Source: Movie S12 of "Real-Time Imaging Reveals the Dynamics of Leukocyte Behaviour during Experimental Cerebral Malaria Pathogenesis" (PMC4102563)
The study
The authors use 2-photon intravital microscopy through an open-skull cranial window to film leukocytes in superficial brain vessels of anaesthetised mice infected with Plasmodium berghei ANKA, and ask how T cell subsets affect them.

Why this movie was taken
It belongs to the adoptive transfer experiments. The recipient is an infected MacGreen×RAG-1−/− mouse, which lacks its own lymphocytes, filmed 7 days after receiving CD8+ T cells (the caption does not say naive or primed). Green is GFP, in the circulation mainly in monocytes and granulocytes, and also in myeloid cells around the vessels outside the lumen. Red is TRITC-dextran filling the vessels. The transferred T cells are not labelled. Single panel, one x–y plane. The printed clock runs from 0 to 30 s over 301 frames, but the methods state 1 frame per second, so timing is uncertain. Printed scale bar 100 µm; the methods give a 300 µm wide field, which does not match it.

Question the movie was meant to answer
How do GFP+ cells in the vessels behave relative to the vessel wall and the blood flow, and how many interact with the wall?

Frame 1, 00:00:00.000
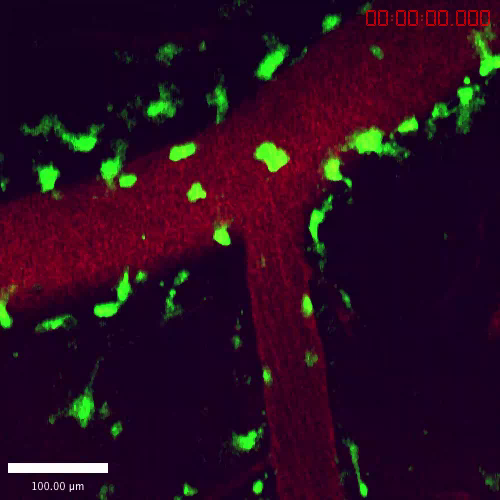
This is a superficial brain vessel joined by a side branch, its plasma filled with TRITC-dextran. In inflamed venules generally, endothelium displays selectins and adhesion molecules such as ICAM-1 and VCAM-1: selectins let leukocytes roll, and integrins then arrest them so they can crawl or stay put. In experimental cerebral malaria, CD8+ T cells help drive disease. Here they are the lymphocytes restored to a RAG-1−/− host, but they are unlabelled, so the movie can show only how GFP+ monocytes and granulocytes behave in their presence.

Two myeloid populations are already apparent. Outside the lumen, irregular cells, some with processes, line both vessels and are probably perivascular or meningeal macrophages, with perhaps some microglia. Within the vessel outline, several compact, rounded or lobed cells lie over the trunk, and smaller ones lie along the branch edges. Their crisp outlines suggest they are held or slowed by the wall, since cells in fast flow should smear or appear only briefly; the lobed one may be two touching cells. Cells over the middle of the trunk could be on its upper or lower wall, or just outside it. The dextran is well confined and the lumen looks open, with faint lengthwise streaks in the branch probably made by passing red cells. One frame cannot separate rolling from arrest, nor give flow direction.

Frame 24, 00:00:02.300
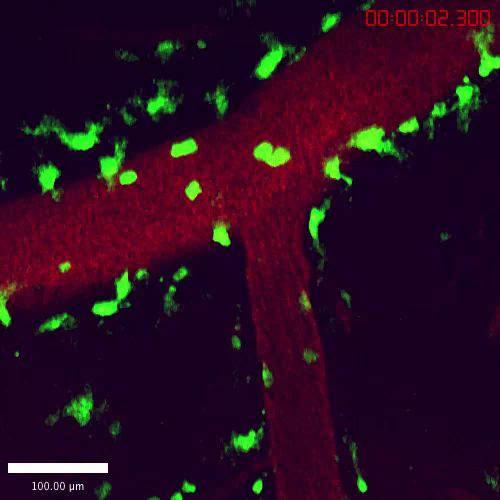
The leukocytes over the trunk are behaving as firmly attached cells rather than rolling ones. Each bright cell stays near its place while others pass. In other inflamed venules, rolling carries cells several body lengths in a few seconds, so integrin-type adhesion is the likelier hold, though no adhesion molecule is visible here. Relative to the perivascular cells, a few have edged 2-4 µm by the printed bar, the midtrunk cell one way along the trunk and the upper-wall cell the other. Tissue motion would carry them together, so slow crawling or reshaping is possible. If the printed clock is right, this took 2.3 s; at 1 frame per second it was about 23 s.

The attached cells are reshaping: the three-cornered trunk cell has become more compact, and the lobed one now shows a cleft, favouring two touching cells over one.

A second population is moving past. One elongated GFP+ cell appears in three consecutive frames, first beside the pair and then farther along the trunk, the first hint of flow direction. Others do not persist, including one now near the trunk's lower wall. The branch-edge cells stay close to their places, one dimming, perhaps through a focus change. Dextran remains confined.

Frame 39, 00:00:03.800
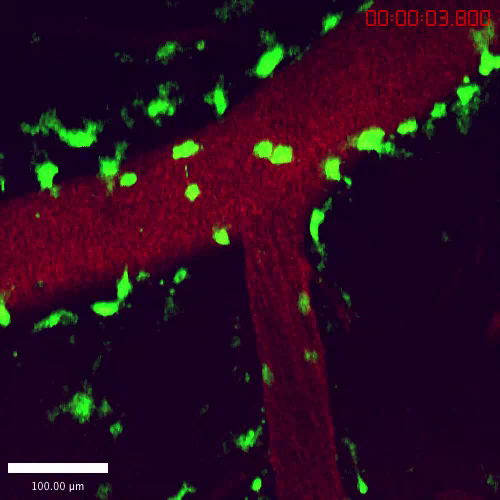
Blood now shows its direction by carrying GFP+ cells along the trunk and out of the branch into it. One passes the pair and moves on through five consecutive frames (2.9 to 3.3 s), in the same direction as the earlier visitor, and another climbs the branch wall into the junction over three (2.7 to 2.9 s). Two streams therefore merge here, which suits a venous confluence, since arteries divide along their flow. These cells advance about 40-55 µm per frame by the printed bar and keep compact outlines. At 1 frame per second that would suit rolling; on the printed clock it would be ten times faster, more like free flow. None is captured. The thin sliver between two attached cells is probably a still faster cell caught by only part of the scan, not a tether.

The two touching leukocytes at the junction now read clearly as separate cells. The one nearer the branch side has moved roughly a quarter of a cell width downstream since the start while its partner barely moved, so shared tissue motion cannot explain it; it is probably spreading or starting to crawl. The other attached cells over the trunk stay close to their places, the formerly three-cornered one rounding up. The three branch-edge cells persist, and perivascular brightening and dimming probably reflects focus.

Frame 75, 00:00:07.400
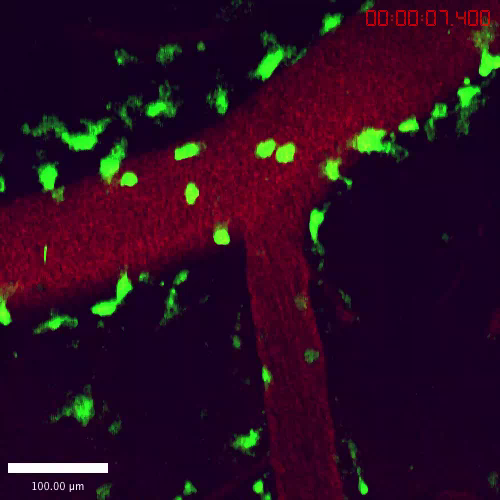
The six compact leukocytes over the trunk near the junction remain attached: none has let go and no new cell has joined them. The former touching pair now has a clear gap, because the cell nearer the branch side has moved on by about 5 µm (printed bar) in the downstream direction it had already begun. Its partner and the perivascular cells moved less, so this looks like slow crawling, with some rounding adding to the gap. The upper branch-edge cell also edges about 3 µm toward the junction, while the other trunk cells shift by only 1-2 µm. The midtrunk cell has lengthened while travelling little, probably through cortical actin remodelling around a maintained adhesion.

Blood flow still carries other GFP+ cells past. One appeared briefly near the wall at the branch mouth and did not stay; another now crosses the trunk as a thin, scan-distorted sliver. The contrast between long residence and fleeting passage supports strong adhesion of a few cells rather than stalled flow. Two branch-edge cells dim while the opposite one brightens, most simply a slight focus change. Dextran remains confined.

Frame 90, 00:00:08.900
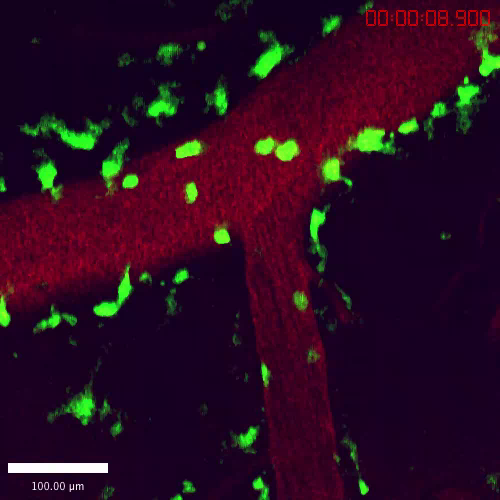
A single GFP+ cell travels the whole trunk past the attached leukocytes without being captured. It enters near the lower wall, passes beneath the midtrunk cell, brushes by the pair and leaves downstream, visible in nine consecutive frames (7.7 to 8.5 s). It keeps a compact outline and advances in uneven steps averaging about 55 µm per frame by the printed bar. The jerky progress and unsmeared shape would suit rolling if the true rate is 1 frame per second; on the printed clock it would be some 500 µm/s, more like flow. Its path agrees with the earlier visitors, so the trunk flows from the end with the upper-wall cells toward the end beyond the pair.

The same six leukocytes stay attached. The upper-wall cell and the pair member nearer the branch side each creep a further 1-2 µm downstream. The pair's outlines touch again, but that cell's centre has not come back, so the contact reflects changing shape or focus rather than return. One dimmed branch-edge cell is bright again and the one below it remains faint, which supports focus change over detachment. Perivascular cells and dextran confinement are unchanged.

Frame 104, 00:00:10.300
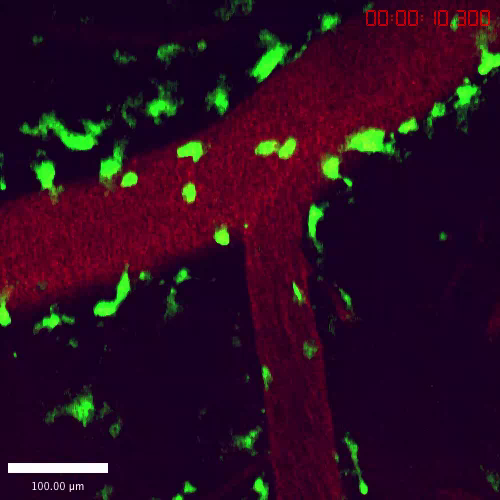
The six leukocytes over the trunk remain attached and are slowly on the move. The upper-wall cell and the pair member nearer the branch side have each crept about 2 µm downstream since the last note, and the midtrunk cell about 1 µm the other way, so the wall holds them against the drag of blood without fixing them in place. A compact GFP+ cell appears far upstream, then probably the same one just past the farther upper-wall cell, while another passes beside the pair; both are gone soon after, without visible capture. A tiny GFP+ spot at the branch mouth has only just appeared and could be a clipped passing cell or a fragment.

The cell near the trunk's upper wall now shows a blunt lobe pointing into the lumen, and the pair has narrowed and nearly parted again. Some perivascular outlines change abruptly at the same time, so a small pulse- or breathing-driven focus shift is likelier than coordinated protrusion. The upper branch-edge cell is suddenly bright and slim, more like a visitor overlapping it. The dextran remains confined at this resolution.

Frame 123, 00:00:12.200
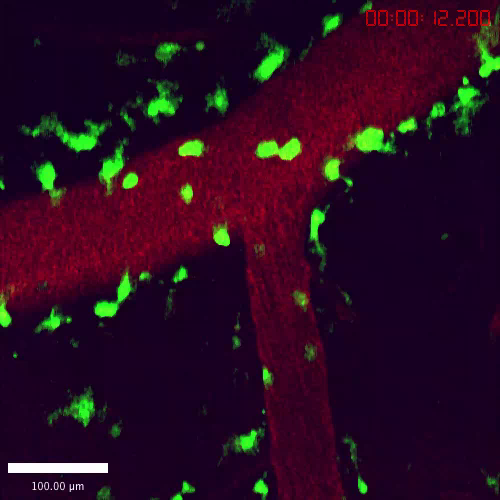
The six bright leukocytes over the trunk stay attached while creeping along the wall: the upper-wall cell and the pair member nearer the branch side each gain about 2 µm downstream, and the midtrunk cell about 2 µm upstream. Movement against the blood cannot be passive drift, so the midtrunk cell is probably crawling under its own power. The upper-wall cell lost its blunt lobe almost at once, too brief for a working protrusion; a focus shift or an overlapping visitor fits better. The upper branch-edge cell went abruptly from slim and bright to rounder and fainter, then stayed attached.

A faint GFP+ spot near the trunk's lower wall keeps its place throughout; it is probably another held cell lying out of focus, so six may underestimate adhesion. A dim cell at the branch mouth is similar: it has flickered there since early in the recording and has edged toward the trunk.

Blood carries other cells through. One can be followed downstream near the upper wall for three frames, and single ones appear in midtrunk, by the pair and in the lower branch, none captured. The tiny spot at the branch mouth also vanished, favouring a clipped passing cell.

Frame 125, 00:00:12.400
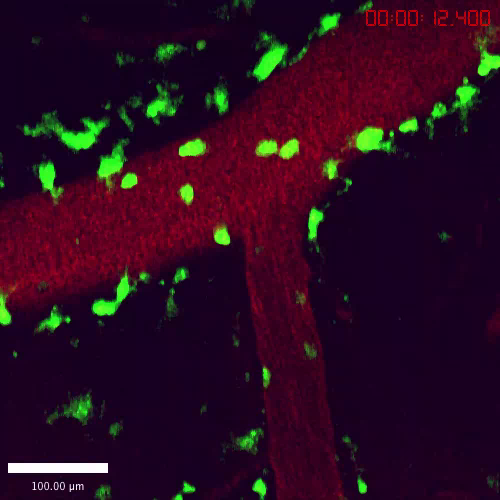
The same six leukocytes remain attached over the trunk, and flow continues past them: the branch still shows dark lengthwise streaks in the dextran, probably red cells excluding the dye as they pass. No bright free GFP+ cell crosses this time, which over so short an interval means little for leukocyte traffic, and too little time passes to show crawling.

The dim cell at the branch mouth has not been swept away like the passing visitors. It fades but stays, as expected of an attached cell slightly out of focus. A still fainter patch above the cell at the lower junction corner also recurs in place, though it barely rises above background.

The upper branch-edge cell dims without sliding, and the pair parts slightly again. Perivascular cells around the branch mouth lose fine outlines at the same time, so a focus shift is likelier than detachment or active reshaping. Dextran remains confined.

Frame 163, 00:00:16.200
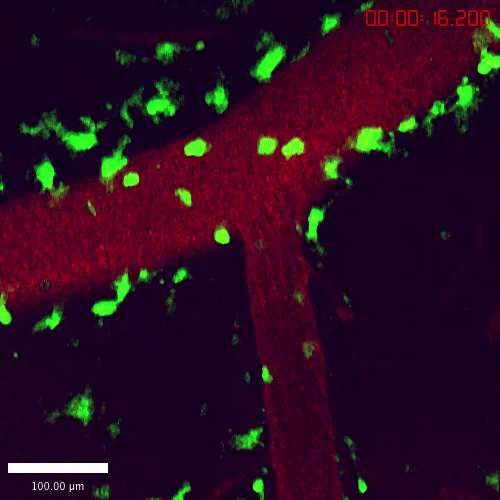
Blood drains the branch into the trunk, and one GFP+ cell makes the whole journey: from 15.5 to 16.1 s it passes the branch-edge cells, rounds the junction beneath the pair and leaves downstream, seen in seven consecutive frames. A second runs along the upper side of the trunk past the upper-wall cell and the pair over four frames. Both keep elongated but unsmeared outlines and advance about 60-80 µm per frame by the printed bar. Neither is captured, though both pass close to attached cells; the upper branch-edge cell's brief brightening is the first one overlapping it.

All six leukocytes over the trunk stay attached, and three are crawling. The upper-wall cell gains nearly 5 µm downstream and the pair member nearer the branch side nearly 4 µm, so the gap in the pair widens and lasts. The midtrunk cell goes about 3.5 µm the opposite way, against the flow, and is now more than half a cell width from where it began. It puts out a blunt lobe toward the upper-wall cell, bends into a comma, then becomes slim and slanted; this builds stepwise and persists, so it is probably actin-driven reshaping of a crawling cell. The dim branch-mouth cell persists, favouring true attachment out of focus. A brief dextran-bright streak crosses the branch, probably a dye-rich particle; dextran stays confined.

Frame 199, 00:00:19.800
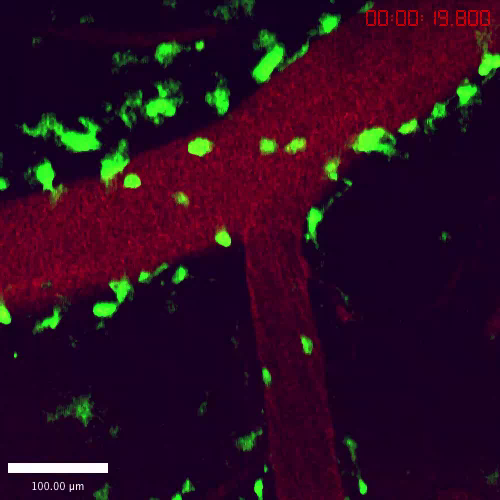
The six trunk leukocytes remain attached without rolling, and the same three keep crawling at about 3-4 µm each by the printed bar: the upper-wall cell and the pair member nearer the branch side downstream, the midtrunk cell upstream. The midtrunk cell's slim, slanted profile meanwhile shortens into a smaller, rounder and progressively dimmer one. It may have pulled its lobe back, or less of it may lie in the optical plane as it changes depth, but its travel has not stopped. The pair also shrinks and dims at the end, as it has fluctuated before.

In the branch, the upper edge cell fades, reappears faintly a little nearer the junction, then is almost lost from view, while the lower one on that side brightens and moves about 3 µm toward the junction. Opposite brightness changes along one wall favour a focus shift, although detachment of the upper cell cannot be excluded from this interval alone.

Free GFP+ cells appear at the junction, along the opposite branch wall and far downstream in the trunk without staying. A fleeting dextran-bright streak at the branch mouth is probably a dye-rich particle carried by blood, not leakage, since dextran stays confined.

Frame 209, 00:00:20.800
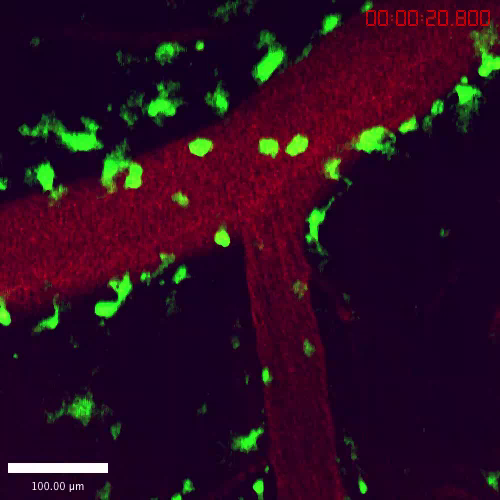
All six trunk leukocytes remain attached, and the branch-edge cell I feared had detached is probably still held: it reappears faintly, about 10 µm nearer the junction than at 16.2 s, and stays. Its lower neighbour dims again without sliding. A cell creeping along the wall while drifting in and out of focus explains this better than release and recapture.

The pair regains its size and brightness almost at once, with the gap still open, so their fading was not weakening adhesion. The midtrunk cell does not recover with them. It brightens modestly, then dims, and stays small, so it has probably retracted its lobe or settled at a different depth; too little time passes to see more than about 1 µm of travel.

A GFP+ visitor now comes along the upper wall. It appears just upstream of the farther upper-wall cell at 20.7 s and overlaps that cell at 20.8 s, giving it a false lobe, so no protrusion need be invoked. Another bright shape appears briefly at the trunk's lower wall. Dark streaks in the branch suggest red cells still flow. Dextran stays confined.

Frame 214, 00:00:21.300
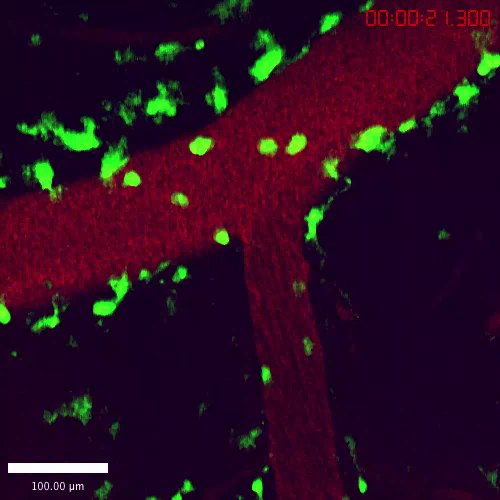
A GFP+ cell skims the trunk's upper wall without being captured, while the six attached leukocytes hold on. First seen upstream of the farther upper-wall cell, then overlapping it, it now lies as a separate compact cell between that cell and the upper-wall cell. The farther cell loses its apparent lobe at once and stays round, so the lobe was this visitor and not a protrusion. Three successive positions, 35-50 µm apart by the printed bar, form a track in the downstream direction established earlier. Its round, unsmeared outline and closeness to the wall suit selectin-type rolling if the true rate is 1 frame per second; on the printed clock the same steps would be some 400 µm/s, which would be flow. Contact with the endothelium cannot be seen directly.

A thin sliver then appears farther along near the same wall and vanishes; it may be the same cell, moving faster, or another.

The midtrunk cell remains small and dim, the pair stays separated, and the branch-edge cells persist, one faintly. Dextran remains confined.

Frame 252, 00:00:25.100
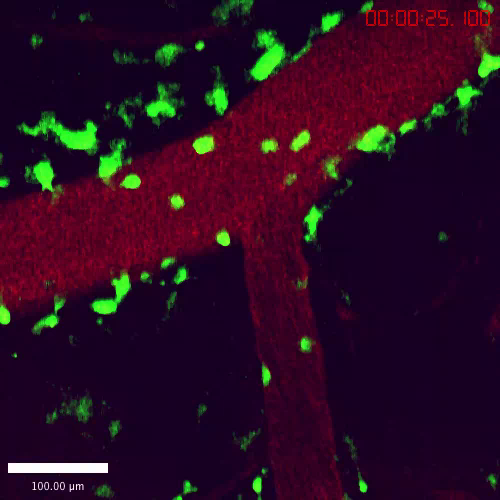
The wall still holds all six trunk leukocytes, and three are plainly crawling. The pair member nearer the branch side stretches and gains about 5 µm downstream (printed bar) while its partner barely moves, so the gap between them is one cell leaving. The upper-wall cell gains about 3.5 µm the same way, and the midtrunk cell about 3.5 µm upstream. The midtrunk cell brightens and rounds up, dims, then brightens again; its recovery shows that the earlier fading did not mark a weakening hold, and small changes in depth explain it better.

Another GFP+ cell comes gradually into view at the trunk's lower wall. It grows brighter and almost doubles in visible area while moving about 5 µm toward the lumen. The gradual gain suggests a cell creeping round the wall into the optical plane, or along its outer face, rather than capture of a passing one.

Blood carries a thin GFP+ sliver across the junction, a cell from below the pair downstream, and a faint, elongated cell through the lower branch; none stays. A dim cell has only just appeared between the pair and branch mouth, too recently to call captured. Another fleeting dextran-bright particle crosses the trunk, while dextran otherwise remains confined. The branch-edge cells persist, the lower one brightening.

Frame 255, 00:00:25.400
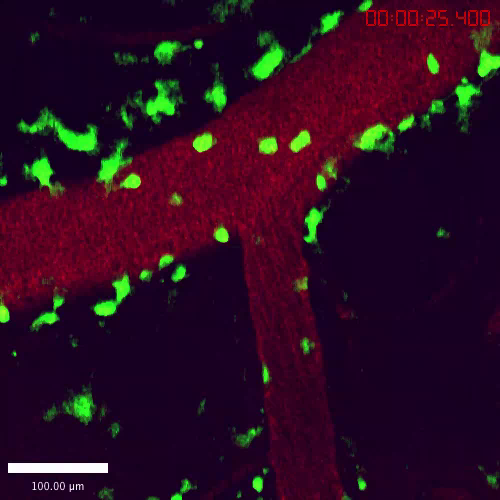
The wall keeps all six trunk leukocytes, and the dim cell between the pair and the branch mouth was not captured: it is gone by the next frame. A compact, unsmeared GFP+ cell then appears beside the pair and, one frame later, a similar cell lies about two body lengths away, near the wall at the branch mouth. That shift runs across or against the flow established earlier, so these are probably two different cells. The second may be the visitor that, one frame before, overlapped the upper branch-edge cell, giving it a bright body for a single frame; that path would follow the branch's drainage into the trunk. It is too recent to call arrested.

A sliver and then a compact cell appear far downstream in the trunk, so traffic continues. The midtrunk cell flickers and one pair member fills out in place, again favouring depth changes over so short a time. Dextran stays confined.

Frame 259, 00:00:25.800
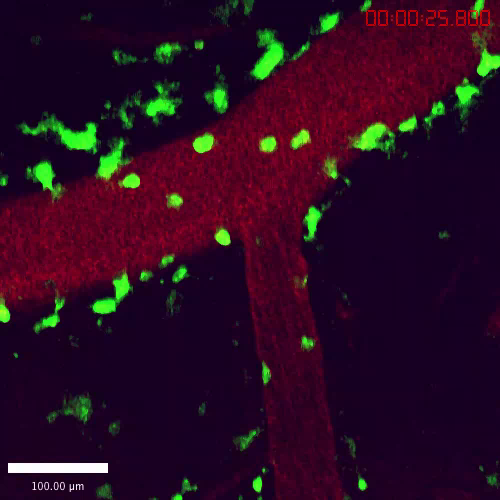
The wall fails to hold the compact GFP+ cell last seen at the branch mouth: it is gone by the next frame, so I discount arrest there. All six trunk leukocytes stay attached, giving the same split between a few held cells and many that only pass.

Other visitors behave similarly. Far downstream in the trunk, one compact cell is followed by another still farther from the junction, consistent with the direction of flow already established, and then it is gone. A compact cell appears once in the upstream trunk. Thin slivers vanish within a frame, probably cells in fast flow that never engage the endothelium.

The midtrunk cell dims, then regains brightness, consistent with small depth changes. The pair's gap persists; the interval is too short to show further travel. The branch-edge cells hold position, the upper one on the wall with two fading, and dextran stays confined.

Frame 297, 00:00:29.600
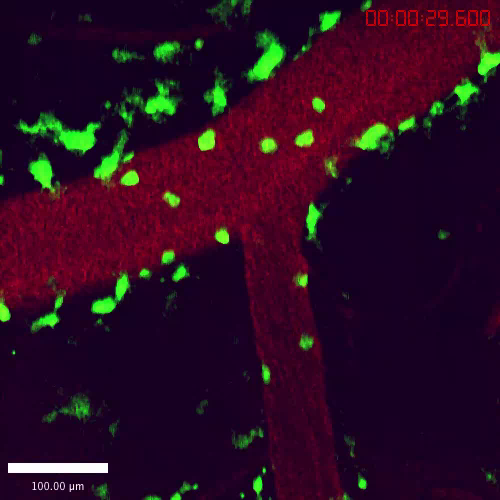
The wall still holds the six trunk leukocytes and three branch-edge cells, and the crawlers keep going. The upper-wall cell and the pair member nearer the branch side each gain nearly 5 µm downstream by the printed bar, and the midtrunk cell about 3 µm upstream, past nearly stationary neighbours. The branch-edge cells on one wall creep about 2 µm toward the junction, and the upper one brightens and stays bright, so it never detached. The midtrunk cell dims, recovers and ends slanted, with a lobe toward the upper-wall cell as before; this may be renewed reshaping or a depth change. The thin tail it briefly carried was probably a passing cell overlapping it.

The cell at the trunk's lower wall is now bright and round and lies across the edge of the lumen outline, so it adds a tenth clear cell, although it could be just outside the endothelium. The dim branch-mouth cell persists too.

Blood carries others downstream, several followed for three frames each, along with slivers and another dextran-bright particle, none captured. A compact cell beyond the pair has only just appeared. The CD8+ T cells are unlabelled, so nothing here shows them acting on the wall.

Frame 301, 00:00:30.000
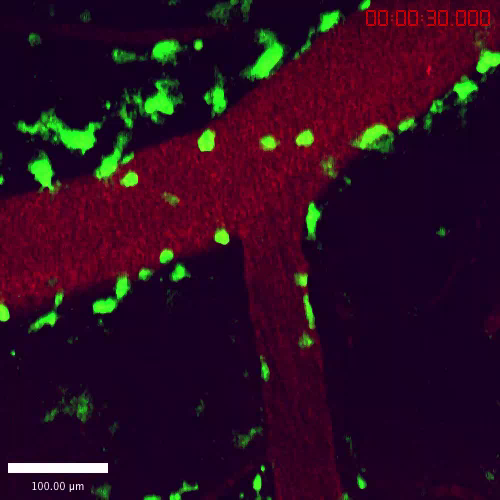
The wall still holds the same six trunk leukocytes, the three branch-edge cells and the round cell at the trunk's lower wall as the recording ends, so about ten GFP+ cells are clearly adherent or lie against the wall, with the dim branch-mouth cell a probable eleventh. The compact cell beyond the pair is gone by the next frame, so it was not captured. Another visitor enters from upstream and can be followed along the trunk for three frames to the farther upper-wall cell, which it overlaps, giving that cell a lobe for a single frame; this is a passing cell and not a protrusion. A sliver also passes near the junction corner.

The midtrunk cell dims without visible travel in so short a time. It is probably leaving the optical plane, though weakening adhesion cannot be excluded because the movie stops here.

An elongated cell has just appeared along the branch wall between the two edge cells. It is about twice as long as its attached neighbours, so it is more likely a passing cell than one spreading on the endothelium, but a single frame cannot establish passage, rolling or capture. Dextran remains confined, with no sign of gross leakage.

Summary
GFP+ leukocytes here follow two regimes. About nine compact cells stay on or over the wall from 0 to 30 s, a tenth comes into view at the trunk's lower wall from about 20 s, and a dim one persists at the branch mouth. Meanwhile blood carries many others past. Some of these can be followed for three to nine frames, always down the trunk or out of the branch into it, so two streams merge here and the vessels are probably venous.

Several attached cells crawl. Relative to nearby perivascular cells, and by the printed bar, the pair member nearer the branch side moves about 34 µm and the upper-wall cell about 27 µm downstream, the midtrunk cell about 24 µm upstream, and the two branch-edge cells on one wall about 23 and 15 µm toward the junction. The dim branch-mouth cell goes about 19 µm the same way. The other pair member, the lower-corner cell, the farther upper-wall cell and the opposite branch-edge cell stay within about a third of a cell width. The midtrunk cell dims at the end, perhaps changing depth or loosening. Dextran stays confined.

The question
Partly answered. About ten GFP+ cells interact stably with the wall: six over the trunk, three along the branch and probably the late lower-wall cell, with the dim branch-mouth cell a likely eleventh. Five or six crawl and four stay almost in place. No passing cell is clearly captured. Compact passing cells advance about 60 µm per frame, and thin slivers are probably faster.

Timing decides what the passing cells are. Crawling would be roughly 3-7 µm/min at 1 frame per second but 30-70 µm/min on the printed clock; patrolling monocytes elsewhere average about 12 µm/min in microvessels and 36 in arteries (PMC5742122). That favours 1 frame per second, at which the compact passing cells, at tens of µm per second, are probably rolling; on the printed clock they would be flowing. The doubtful scale could lower all speeds by 40%. Cells at the outline could lie just outside the lumen.

The CD8+ T cells are unlabelled. In the study's one saline-transfer movie (S11), large compact cells appear in the lumen only twice in 242 frames, against about 100 in 301 here. That fits an effect of the transfer, but one film each, with possibly different display settings, cannot prove it.

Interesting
1. Crawlers move both with and against the blood: the midtrunk cell goes upstream while the upper-wall cell goes downstream. Passive drift cannot do this, so active crawling is very likely; patrolling monocytes elsewhere migrate with or against flow (PMC5742122). Confidence is high. Test: block LFA-1 or VLA-4, both implicated in monocyte adhesion in infected brain venules (PMC7062284), and track in z-stacks with tracer beads.

2. Three cells in the branch move toward the junction, which is downstream. They may share a flow or endothelial adhesion cue, but the numbers are small and two of the cells are often faint. Confidence is moderate in the shared direction, low in its cause. Test: map flow and ICAM-1/VCAM-1 along many branches.

3. Motile and nearly stationary cells share one vessel. In the same study's movies of infected MacGreen mice, the interacting GFP+ cells carried Ly6C and not Ly6G (S5, S6), so most here are probably monocytes, and the difference may be one of activation state rather than monocyte against neutrophil; some stationary cells may be perivascular. Confidence in the difference is high, in its cause low. Test: stain Ly6C in this transfer setting, resolve depth, and compare speeds with saline recipients.

